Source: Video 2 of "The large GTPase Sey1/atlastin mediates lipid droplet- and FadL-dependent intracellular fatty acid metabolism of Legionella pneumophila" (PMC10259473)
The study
The authors infect the amoeba D. discoideum with L. pneumophila, which lives inside it in a Legionella-containing vacuole (LCV), and ask how LCVs and host lipid droplets behave towards each other and which host and bacterial factors matter.

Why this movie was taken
It is one of four live recordings combining two amoeba strains (parental Ax3 or Δsey1) with two bacterial strains (wild-type JR32 or ΔlegG1). This one is Ax3 with ΔlegG1, which lacks LegG1, a bacterial effector that activates the host GTPase RanA. Amoebae were fed 200 µM palmitate overnight. P4C-GFP (green) marks the LCV membrane and mCerulean (blue) the bacteria. Lipid droplets carry mCherry-Plin (perilipin, a droplet coat protein) and LipidTOX Deep Red (neutral lipid); these appear in red and orange, but which colour is which is not stated. Single panel, confocal, deconvolved. Recordings last 60 s; the printed clock runs from 0 to 51 s in the usable frames. The time after infection is not visible in the frames seen. Scale bar 0.5 µm.

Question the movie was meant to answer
How do lipid droplets and the LCV behave relative to each other over about a minute when the bacteria lack LegG1?

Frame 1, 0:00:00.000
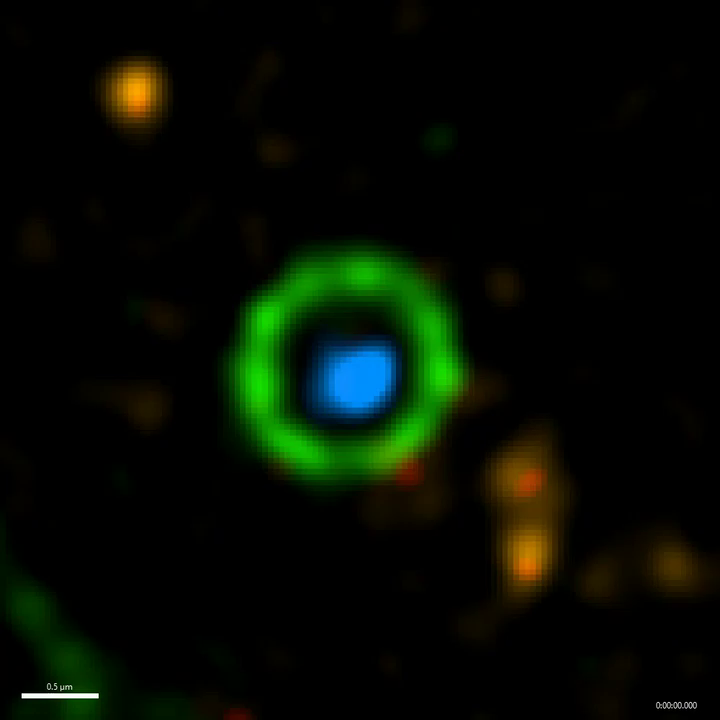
An amoeba is holding a single *Legionella* inside a vacuole that the bacterium has remodelled with its secreted effectors. P4C binds PtdIns(4)P, so the continuous P4C-GFP rim reports a closed vacuole whose membrane already carries this lipid, as established LCVs do in other work. The rim is about 1.5 µm across and surrounds one compact mCerulean-positive bacterium, probably cut across its short axis. The P4C-positive strand farther out is probably plasma membrane, which also contains PtdIns(4)P.

Around the LCV lie lipid droplets: neutral-lipid cores under a phospholipid monolayer coated with proteins such as perilipin. Palmitate feeding drives the host to store fatty acid in them, and they could be a source of lipid for the bacterium. LegG1 normally activates RanA, and in other work this promotes microtubule assembly and LCV motility; its absence here tests whether that pathway helps droplets reach or stay at the vacuole.

At the start, the clearest droplets, positive for both droplet signals, stand off the membrane: two neighbours roughly half a micrometre or more away, and one farther off. Only a small spot dominated by one droplet marker touches the P4C rim. One optical plane cannot show whether that is a docked droplet or a chance overlap.

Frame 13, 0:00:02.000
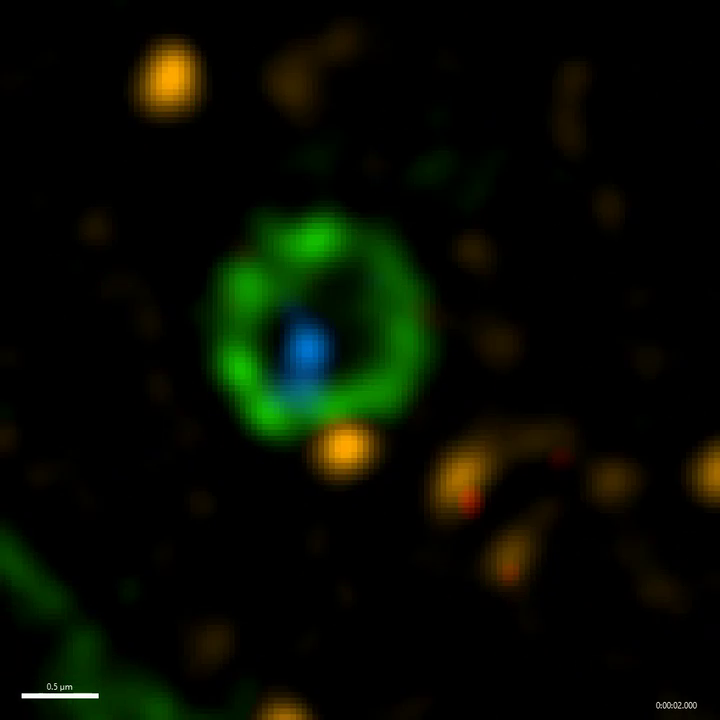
A lipid droplet now sits directly against the cytosolic face of the LCV, so the vacuole can come into close apposition with a droplet even without LegG1. At 1 s only a faint droplet-marker strand linked the P4C rim to a droplet about half a micrometre away; by 2 s a compact droplet, roughly 0.4 µm wide, abuts the rim. It is probably not that same droplet, because a similar one still occupies nearly the same place relative to the LCV.

The newcomer could have moved in through the cytosol or come into the plane from above or below. The second is quite likely: the mCerulean section of the bacterium shrinks and dims and the P4C rim turns patchy, so the LCV has probably tilted or shifted in depth rather than lost PtdIns(4)P. The contact droplet shows mainly one droplet marker, but the distant droplet's marker balance also changes within a second, so this says little about its coat or core. Whether this contact is stable docking depends on how long it lasts.

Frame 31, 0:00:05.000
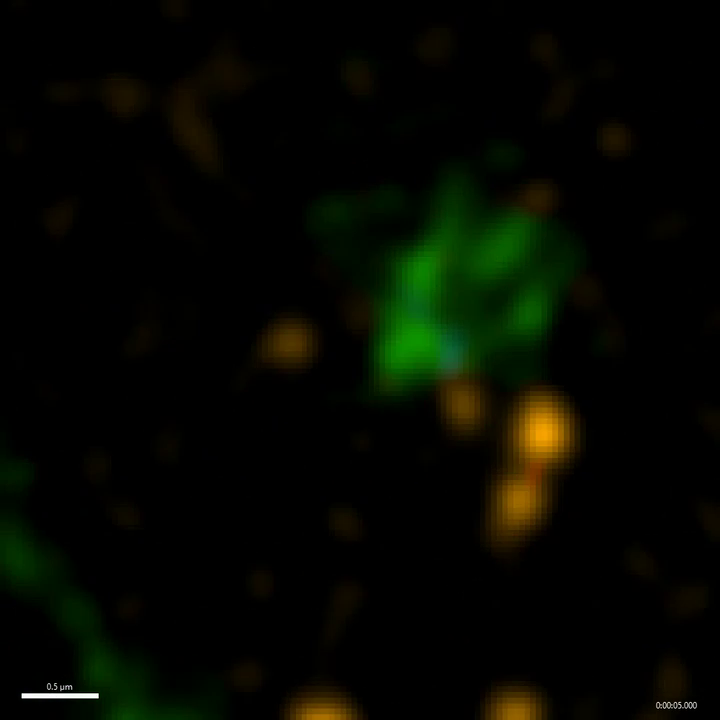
The LCV keeps a droplet at its membrane while it moves, which favours real attachment over a chance overlap. From 2 to 5 s the vacuole shifts by roughly 1 µm, mostly after 3 s, while the probable plasma membrane moves much less. A droplet stays against the same side of the P4C rim in every image and travels with it. It is probably the same droplet throughout, although one-second sampling leaves room for exchange.

A second droplet touches another side of the LCV at 3 to 4 s, but by 5 s the nearest droplet there is about 0.4 µm away, so not all contacts last. Two other droplets come to lie side by side without visibly merging.

Without LegG1 the LCV is therefore not immobile, though cytoplasmic flow could carry it passively. By 5 s the P4C ring has become broken patches and mCerulean has almost gone, probably because the plane now grazes the vacuole's cap; rupture is less likely, but one plane cannot exclude it.

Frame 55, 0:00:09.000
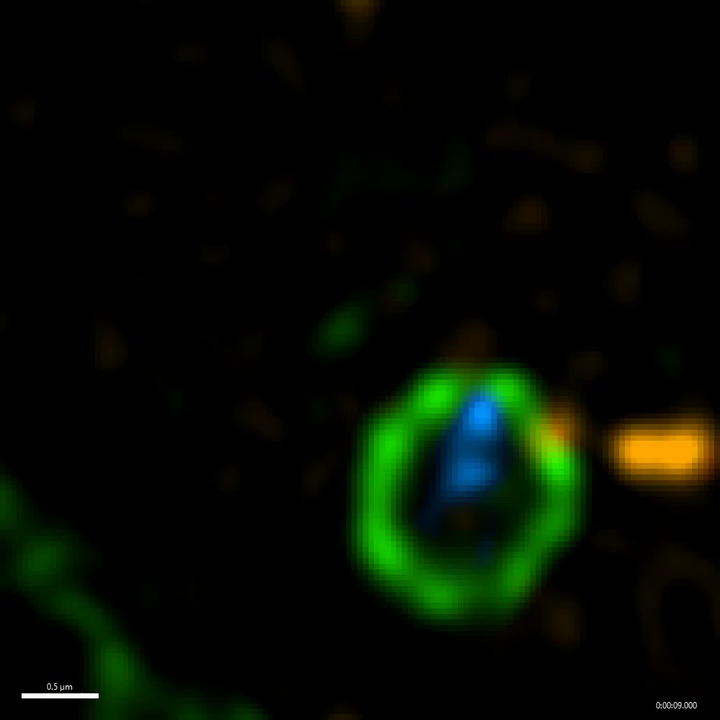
The LCV is intact and mobile without LegG1. The nearly continuous P4C ring returns at 6 s and again at 9 s around a clear mCerulean-positive bacterium, so the patchiness at 5 and 7 s was a grazing section, and rupture is now unlikely. From 7 to 9 s the vacuole moves by about 1 µm while the probable plasma membrane barely shifts.

A droplet is at the LCV membrane at every time point, but the contact site moves from one side of the vacuole toward the other. The droplet itself advances less than the vacuole, and the bacterium also changes sides, so the LCV may be turning with the droplet attached; sliding along the membrane or exchange of droplets would look similar. By 9 s the droplet signal overlaps the P4C rim, which suggests tight apposition but cannot show entry into the lumen.

Another droplet touches the opposite side only at 8 s. Two bright droplets nearby close into one oblong body, clustered or possibly fusing, still unattached.

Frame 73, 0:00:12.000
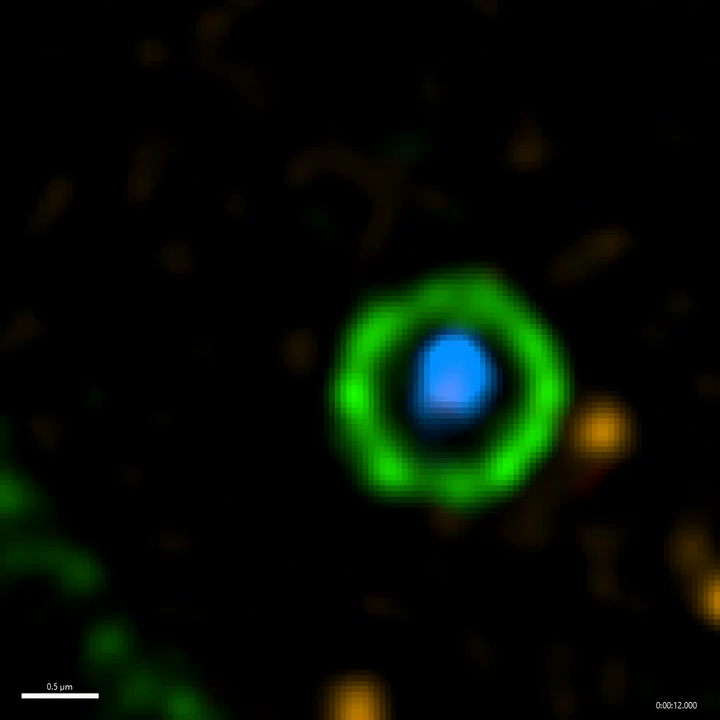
The LCV is tumbling, and its droplet contacts are being rearranged as it turns. At 10 s the mCerulean-positive bacterium appears as a rod at least 1 µm long inside an oval P4C rim. By 12 s it is a compact disc about 0.6 µm wide inside a round, continuous rim. An intact vacuole rolling from lengthwise to end-on explains both changes, though a depth shift may contribute. The LCV also moves about 0.7 µm between 10 and 11 s and less afterwards, while the probable plasma membrane shifts little.

The contact droplet stays at the rim at 10 s, and its signal reaches the luminal side at 11 s. That could be a droplet above or below the section, or one indenting the membrane; entry is unproven. By 12 s it has gone from that site, and a droplet about 0.3 µm wide lies just outside the rim across a thin dark gap of under 0.2 µm. This is probably one from the nearby cluster, which was also 0.1 to 0.2 µm off the rim at 11 s. Direct apposition has therefore ended in this plane, and a close neighbour has taken its place.

At 11 s that cluster's ends differ in marker balance, which weakens the case for fusion.

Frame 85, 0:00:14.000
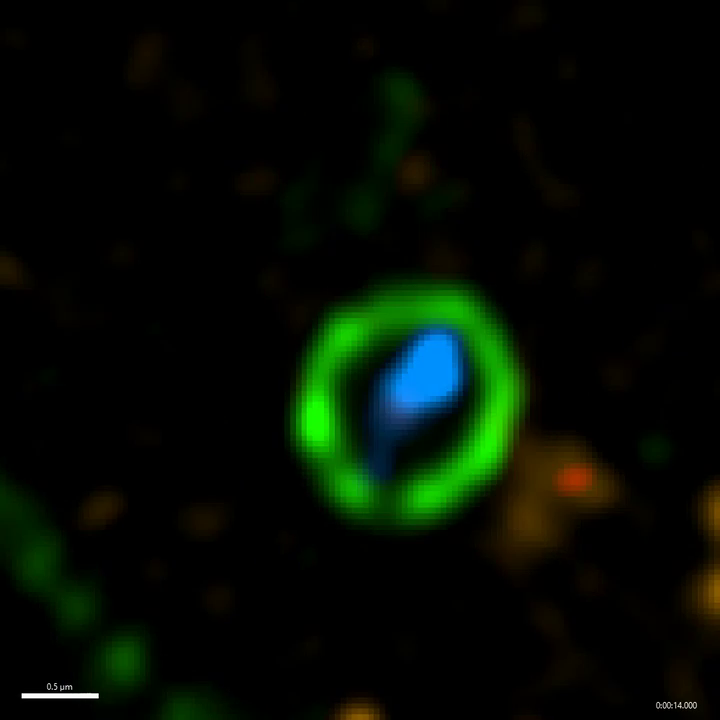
The LCV keeps its droplet neighbour close while its travel slows. It drifts only about 0.3 µm in 2 s. The probable plasma membrane shifts the same way by about 0.1 µm, so movement of the whole cell could account for part of the drift and local flow for the rest. The droplet stays beside the P4C rim at 12 and 13 s, within about 0.2 µm but with a thin dark gap, and moves along it by about 0.2 µm as the vacuole drifts. Moving together in flow explains this as well as a loose tether would.

By 14 s the droplet has become a broad, dim patch bordering the rim, with a compact spot of the other droplet marker inside it. It has probably left the focal plane, since lipid breakdown would hardly dim it within a second. The spot could be a second droplet.

The bacterium lengthens from a disc to a tapered body about 1 µm long with a faint tail, which supports a rod tilting back toward lengthwise inside a closed vacuole. A weak P4C-positive strand grows clearer nearby, possibly a PtdIns(4)P-bearing host membrane, but it does not join the LCV.

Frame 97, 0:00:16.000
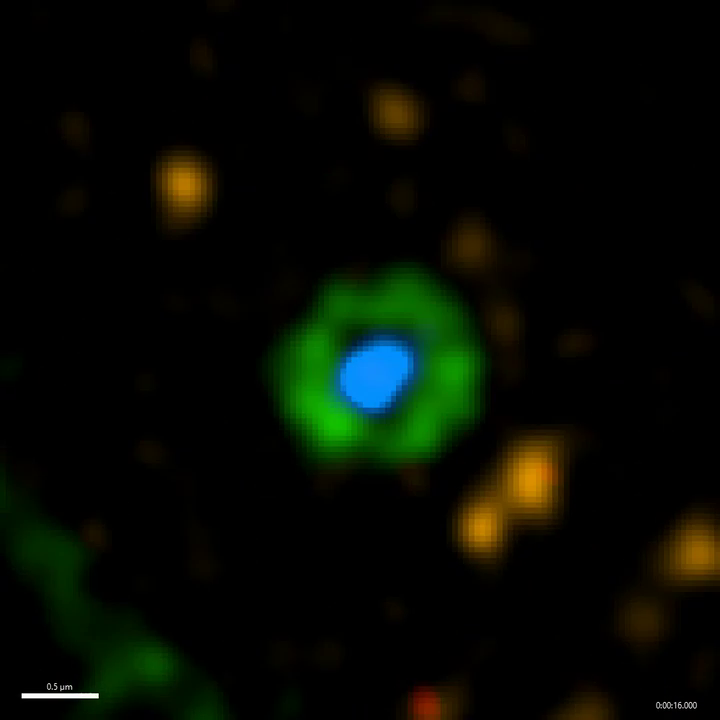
The LCV shows no clear droplet contact in this plane, but the widening gap does not mean that its neighbours are leaving. The broad patch bordering the P4C rim at 14 s sharpens by 15 s into two adjoining droplets about 0.2 µm off the membrane, and by 16 s the gap is about 0.3 µm. That patch was therefore probably two out-of-focus droplets, not one. They stay distinct, so they cluster without visible fusion.

Between 15 and 16 s the pair comes no farther from the vacuole's centre, and if anything about 0.1 µm nearer. The P4C outline instead narrows from about 1.5 to 1.3 µm across and its rim turns thick and dim, while the bacterium becomes a compact disc about 0.6 µm across. The plane is probably moving toward the vacuole's cap, where the membrane curves away from the droplets, so no released tether is needed and contact above or below this section remains possible. The nearby P4C strand also disappears while new droplets come into view, which fits a depth change. Dim droplet signal touches another part of the rim at 15 s and lies just off it at 16 s, perhaps another brief encounter.

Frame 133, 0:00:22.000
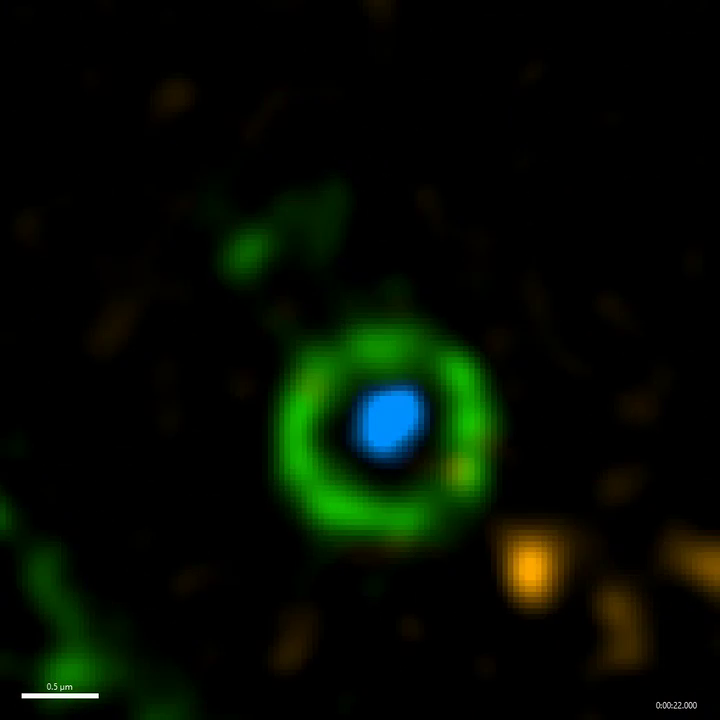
The LCV stays separated from its nearest clear droplets for most of this interval, so without LegG1 they remain neighbours more than partners. The gap is narrowest at 17 s, about 0.1 µm, widens to roughly 0.5 µm at 20 s and is about 0.2 µm at 22 s. The vacuole drifts only about 0.4 µm, with the droplets and probable plasma membrane shifting broadly the same way, which suggests flow or cell movement. The paired droplets look like one body at 17 to 18 s but two-lobed at 19 s, so overlap is likelier than fusion.

The P4C rim sharpens into a thin ring by 20 s, supporting the earlier grazing section. Inside, the bacterium lengthens, shows faint side lobes at 20 to 21 s and becomes a disc again, probably still tumbling. Small droplet-marker spots overlap the rim at 22 s, perhaps small or out-of-plane droplets.

P4C-positive patches, probably PtdIns(4)P-bearing host membranes, come within about 0.3 µm of the LCV without visible fusion.

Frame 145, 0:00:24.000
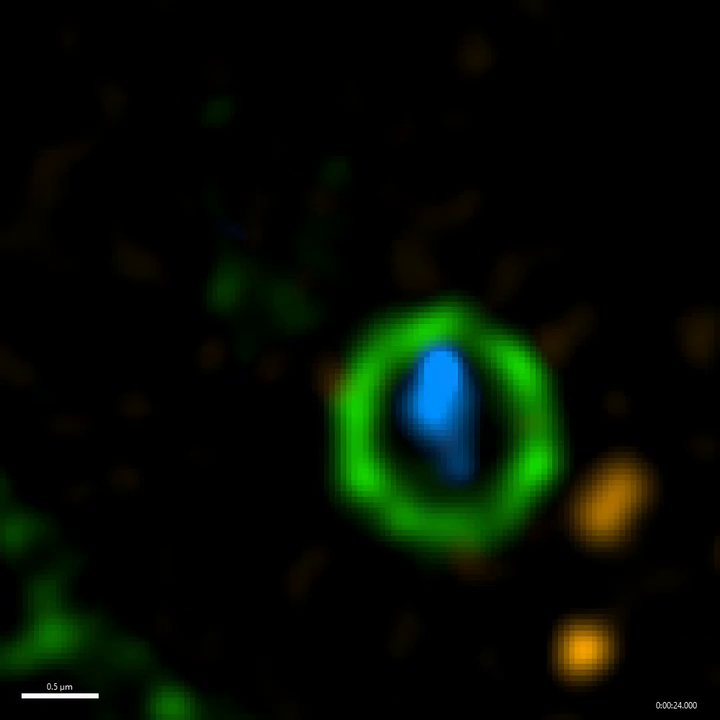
The intact LCV keeps moving through the cytoplasm without LegG1 and draws closer to a lipid droplet, but no stable contact forms. It travels about 0.4 µm at a fairly steady pace while the probable plasma membrane shifts slightly the opposite way, so movement of the whole cell is a poor explanation here. Local cytoplasmic flow or remaining cytoskeletal transport could each drive it.

The gap to the nearest clear droplet goes from about 0.2 to 0.3 and then 0.1 µm, more like jostling than a fixed tether. Two droplets lie side by side at 23 s, but at 24 s the two in view are almost 1 µm apart. If they are the same pair, they were only briefly clustered, not fusing.

The P4C rim stays continuous as the bacterium lengthens from a disc to a tapered body about 0.9 µm long, probably tilting again. The rim spots at 22 s did not persist and resemble the faint background specks, so they are weak evidence for small droplets.

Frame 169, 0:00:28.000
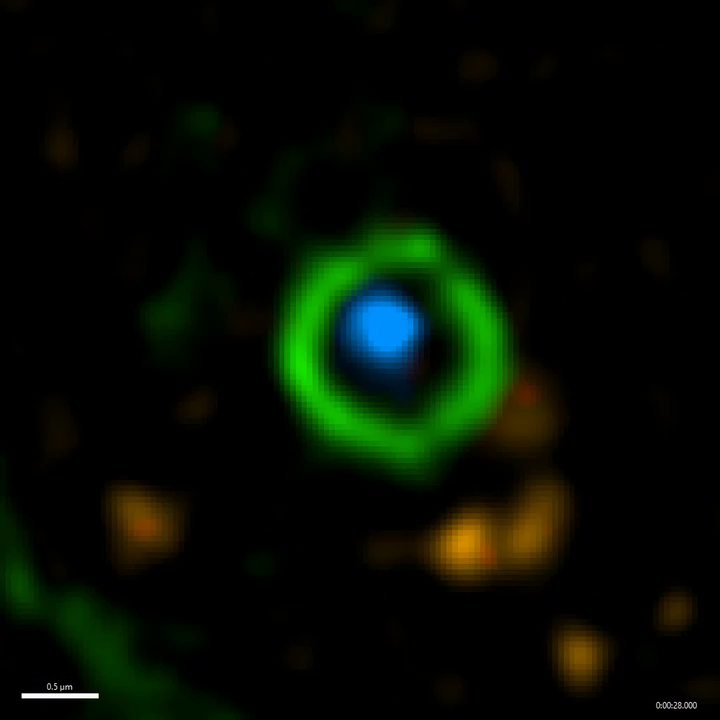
The LCV breaks out of a slow phase and moves quickly past its droplet neighbours, gaining a contact at its membrane. From 24 to 27 s the vacuole drifts by only about 0.2 µm. A clear droplet stays beside it, about 0.2 µm off the P4C rim at 25 s and 0.1 to 0.2 µm at 26 and 27 s, too close to the resolution limit to exclude loose docking. Between 27 and 28 s the LCV shifts about 0.6 µm while the probable plasma membrane moves less than 0.1 µm. Slow drift then one quick step fits either a brief cytoskeletal pull or a burst of local flow, so some mobility persists without LegG1.

The step tests that neighbour's attachment, and it does not follow: by 28 s the clearest pair, probably including it, lies about 0.3 µm from the rim and has moved mainly sideways. A dimmer droplet carrying both markers now abuts the vacuole, near where faint droplet signal touched the rim at 27 s. The LCV may have moved against it, although a depth shift could also have revealed it.

The bacterium, tapered until 27 s, becomes a compact disc during the same step, so the intact vacuole probably rolled as it moved.

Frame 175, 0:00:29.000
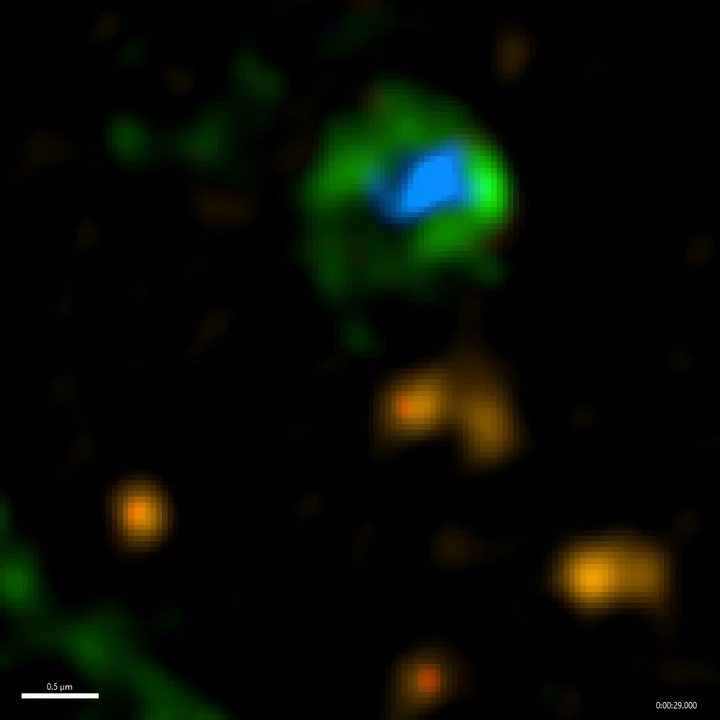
The LCV makes its fastest move so far without LegG1, about 1 µm in 1 s, and loses its visible droplet contact. The droplet abutting the rim at 28 s is no longer there, and the nearest clear pair lies about 0.6 µm from the main P4C-positive membrane, with only faint droplet signal reaching toward it. That contact was therefore brief in this plane, whether it released or left focus.

The droplets' identities are ambiguous. The pair may have travelled nearly as far as the LCV, about 0.9 µm the same way, or one member may be the former contact droplet left behind. Small P4C-positive membranes nearby also appear displaced in the LCV's direction, while the probable plasma membrane and a droplet near it barely move. This favours local cytoplasmic flow over movement of the whole cell, though cytoskeletal transport remains possible.

The P4C rim becomes patchy and the bacterium lengthens from about 0.6 to 0.8 µm, close to the brightest patch, so the LCV probably rolled or shifted in depth again; rupture is less likely.

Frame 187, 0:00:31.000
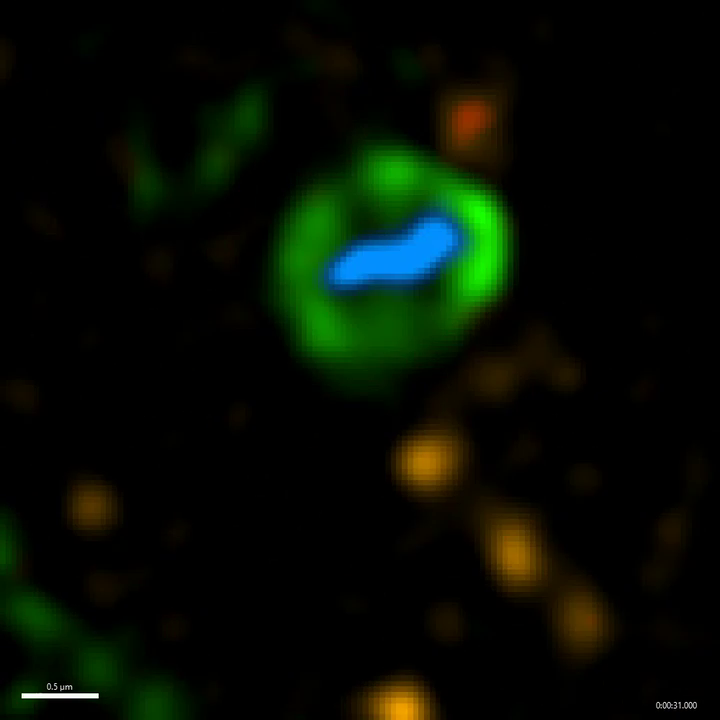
The LCV turns back after its fast move, so without LegG1 it jolts to and fro here rather than travelling steadily. From 29 to 30 s the vacuole, with its bacterium, shifts about 0.4 µm back toward where it came from, and by 31 s it has almost stopped. The nearest droplet pair makes almost the same return movement without touching the LCV, while the probable plasma membrane hardly moves. Shared reversal fits local flow that swings back, or elastic recoil of the cytoplasm after a pull; two motors pulling in opposite directions would not by themselves carry detached droplets. More distant droplets do not share the direction, and by 31 s some move sideways by up to 0.5 µm, so any flow is local and the droplets are not tethered as a group.

The nearest clear droplet stays about 0.4 to 0.5 µm off the rim. On another side, a droplet dominated by one marker appears at 31 s about 0.1 µm from the membrane, where only faint signal lay before, so it probably came into focus rather than travelled in.

The patchy P4C rim closes into a ring around a rod about 1 µm long, making rupture unlikely. The bacterium's two lobes at 30 s disappear by 31 s, so they are no evidence of division.

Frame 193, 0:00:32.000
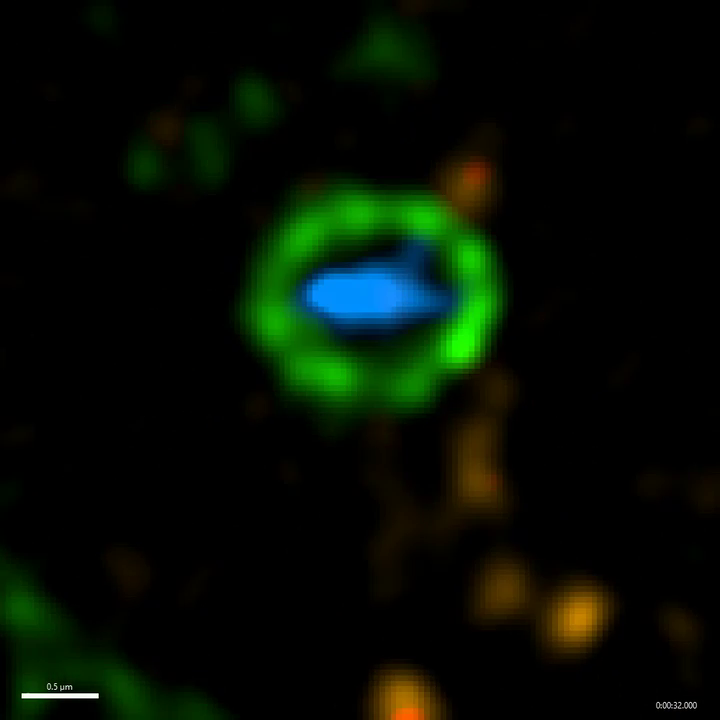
A lipid droplet makes contact with the LCV, and this time it follows the vacuole as it moves. The droplet that came into view beside the rim at 31 s shifts about 0.4 µm in the same general direction as the LCV, which moves about 0.3 µm, and it now abuts the P4C-positive membrane. Shared movement fits a tether or local flow carrying both, and one second of contact cannot separate them. The small P4C-positive membranes nearby do not follow and, like the probable plasma membrane, shift only slightly, so any flow must be quite local.

On another side, faint droplet signal nearly reaches the rim, while the clear droplets beyond remain detached and change arrangement.

The P4C rim sharpens into a thin, continuous ring about 1.7 µm across, probably because the plane now cuts nearer the vacuole's middle. The bacterium broadens and shows two faint prongs at one end, more likely tilting or blur than division.

